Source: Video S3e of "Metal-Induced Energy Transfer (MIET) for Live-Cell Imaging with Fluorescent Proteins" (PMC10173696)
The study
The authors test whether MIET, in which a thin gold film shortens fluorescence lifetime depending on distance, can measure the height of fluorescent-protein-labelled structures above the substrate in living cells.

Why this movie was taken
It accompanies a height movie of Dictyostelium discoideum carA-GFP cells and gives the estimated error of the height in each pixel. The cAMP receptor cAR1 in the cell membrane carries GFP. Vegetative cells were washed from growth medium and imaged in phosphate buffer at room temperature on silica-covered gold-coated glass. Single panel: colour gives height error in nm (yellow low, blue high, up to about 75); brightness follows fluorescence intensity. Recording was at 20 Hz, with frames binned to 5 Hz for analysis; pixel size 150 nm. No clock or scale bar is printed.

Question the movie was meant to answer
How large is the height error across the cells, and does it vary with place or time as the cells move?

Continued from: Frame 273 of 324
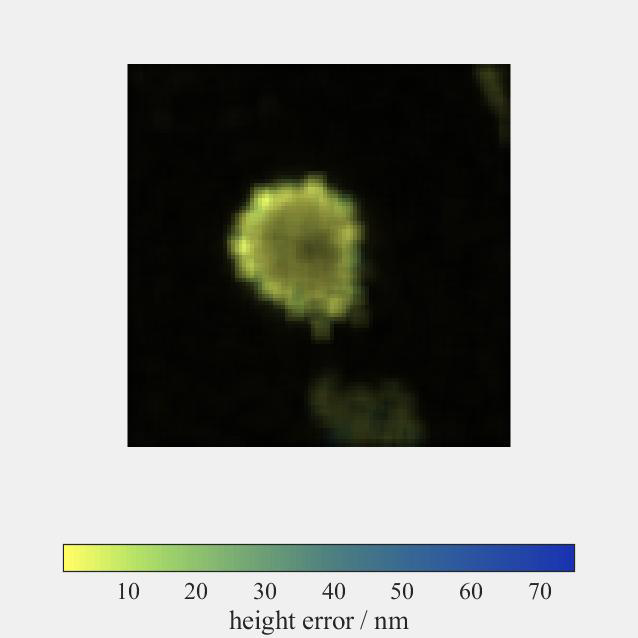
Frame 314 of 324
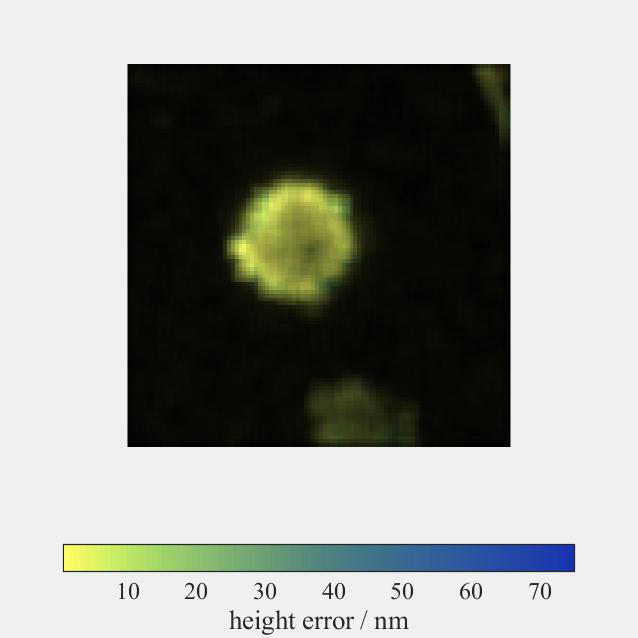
The amoeba finishes drawing in its neighbour-facing extension and settles on a smaller, almost circular base of about 20 µm², while the dark spot in its underside swells and then largely fills in. At its peak the spot is about 1.5 µm across and only half as bright as the membrane around it; it then shrinks and fades to a faint remnant. The companion height map reads only about 4–5 nm lower inside it, so a dip toward the gold is unlikely to be the whole cause. A contractile vacuole swelling against the ventral membrane and then emptying fits better, as it would push other labelled membranes out of the optical section, and Dictyostelium in dilute buffer must expel water. In other work, vacuoles marked with dajumin lasted about 34 s on average in water [PMC7262877]; the darkening here lasts some 60 frames, about 12 s if frames are 0.2 s apart. There is no vacuole marker, so this remains a guess.

A short process juts from the flank beside the spot near its peak and soon withdraws. The neighbour-facing tip fades late, probably peeling off under cortical tension, while one bright knob on another flank persists, perhaps still attached. The neighbour fills out its facing edge but does not reach the amoeba.

Footprint error stays near 4 nm and rises little in the dark spot, to perhaps 5–10 nm, so even where light is halved the height stays fairly well known.

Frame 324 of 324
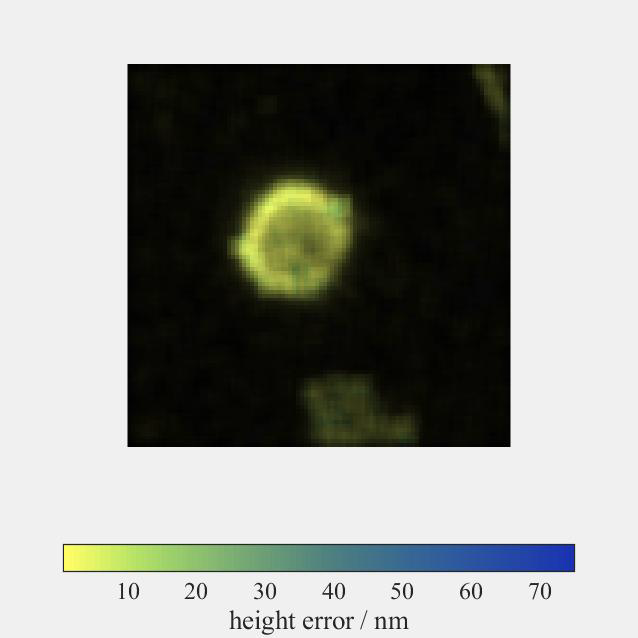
The amoeba stays rounded and nearly stationary, ending the movie less than 1 µm from where it began. It has also become quiet: its outline now changes by only about 2–3% of its area per frame, against about 16% at the start. Its last neighbour-facing trace vanishes early, and the bright flank knob I thought might still be attached shrinks to a dimmer stub, so it too is being drawn in. The rim becomes smoother as small knobs are absorbed, probably under cortical myosin II tension, but it does not gain brightness over the base. For most of these frames the companion height map keeps it about 7 nm above the base, consistent with membrane curving upward. One small corner on the opposite flank persists.

The base itself now reads near 40 nm, against about 46 nm at the start, so the underside may have settled slightly. The cell has also faded to about half its initial brightness relative to the neighbour, probably by bleaching, and a weaker signal could bias that height. Light exposure might contribute to the loss of protrusion, but nothing here reports it.

The dark spot lingers faintly, varying without a clear trend. The neighbour keeps its distance, with a step forming between its facing lobe and side arm. Footprint error remains near 4 nm, reaching roughly 10–20 nm in small patches at the corner and lower base.

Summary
A Dictyostelium amoeba crawls when actin-driven protrusions and myosin-driven contraction are coordinated with attachment and peeling of its underside. Here only the membrane is labelled (cAR1-GFP), so those drivers are inferred. The companion height map puts this cell almost 50 nm above the surface on average, and the other movie's cell below 30 nm, which supports the vegetative stage. Times assume 0.2 s per frame, which the movie does not print. Lobes that gain 1.5 µm in one frame would then move at about 7 µm/s, far above the 0.55 µm/s of pseudopods [PMC7725310], so they are blebs or the frames are further apart.

The central cell probes without travelling and ends less than 1 µm from its start. Lobes, fingers and spikes appear and withdraw around its margin, and one flank often grows as another shrinks. It is contracted by 12 to 16 s (frames 61–82), probes again, and rounds up near 26 s (frame 131) with a dark spot in its underside. It elongates toward its neighbour, extends at both ends near 40 s (frame 200), then shifts protrusion to its flanks (frame 209, 42 s). From about 43 s it draws in its extensions, shrinking from about 40 to under 20 µm² and growing quiet: its outline changes by about 16% of its area per frame at the start and 2–3% at the end. The neighbour repeatedly approaches and retreats, with contact never resolved.

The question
Yes, within the limits of reading colours. Error is about 3–4 nm across the central footprint, whether the cell is spread (frames 1, 45), elongated (frame 209) or rounded (frame 324), so it hardly varies with time or overall shape, even as the cell fades. It varies with place: about 5–8 nm along the rim, 7–15 nm at faint margins and fingertips, and above 20 nm only in scattered very dim points. In the darkest ventral spot it stays about 4–10 nm. Low photon number probably explains much of this, but the neighbour, several times dimmer, still has about 6 nm, so brightness is not the only factor. Brightness is scaled separately in each frame, so changes between frames do not report height. Video compression blurs colour, so single points of high error may be underread.

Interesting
First, a dark ventral spot comes and goes at different places (frames 36–41, 100–103, 130–134, 181–188) and lasts longest late (about frames 246–304, fading after that). At its peak it is about 1.5 µm across and half as bright as its surroundings, yet only 4–5 nm lower in the height map. A dip toward the gold is therefore probably not the main cause; a contractile vacuole pressing on the ventral membrane and displacing other labelled membranes fits better. A vacuole marker such as dajumin in a second colour would test this.

Second, the rim becomes brighter than the base, from nearly equal at the start to about 1.5-fold from frame 181, when the cell is elongated as well as when it is round. It is usually 7–10 nm higher than the base. Membrane curving upward fits, with moderate confidence, but rounding is not required. The base also drops from about 46 to 40 nm as the cell fades to half its brightness relative to the neighbour. Real settling and bias from a weakening signal cannot be separated here; imaging at different light doses would test both this and whether light quiets the cell.

Third, the cells' withdrawals are not simply paired. In the first two encounters the amoeba draws back first and the neighbour later (frames 61–85 and 142–170); around frame 209 the neighbour starts to leave while the amoeba's area is still full; only in frames 211–232 do both shrink together. They also approach without recoil, so confidence in contact repulsion is low. Timing withdrawals in many touching and isolated pairs would show whether contact raises their rate.

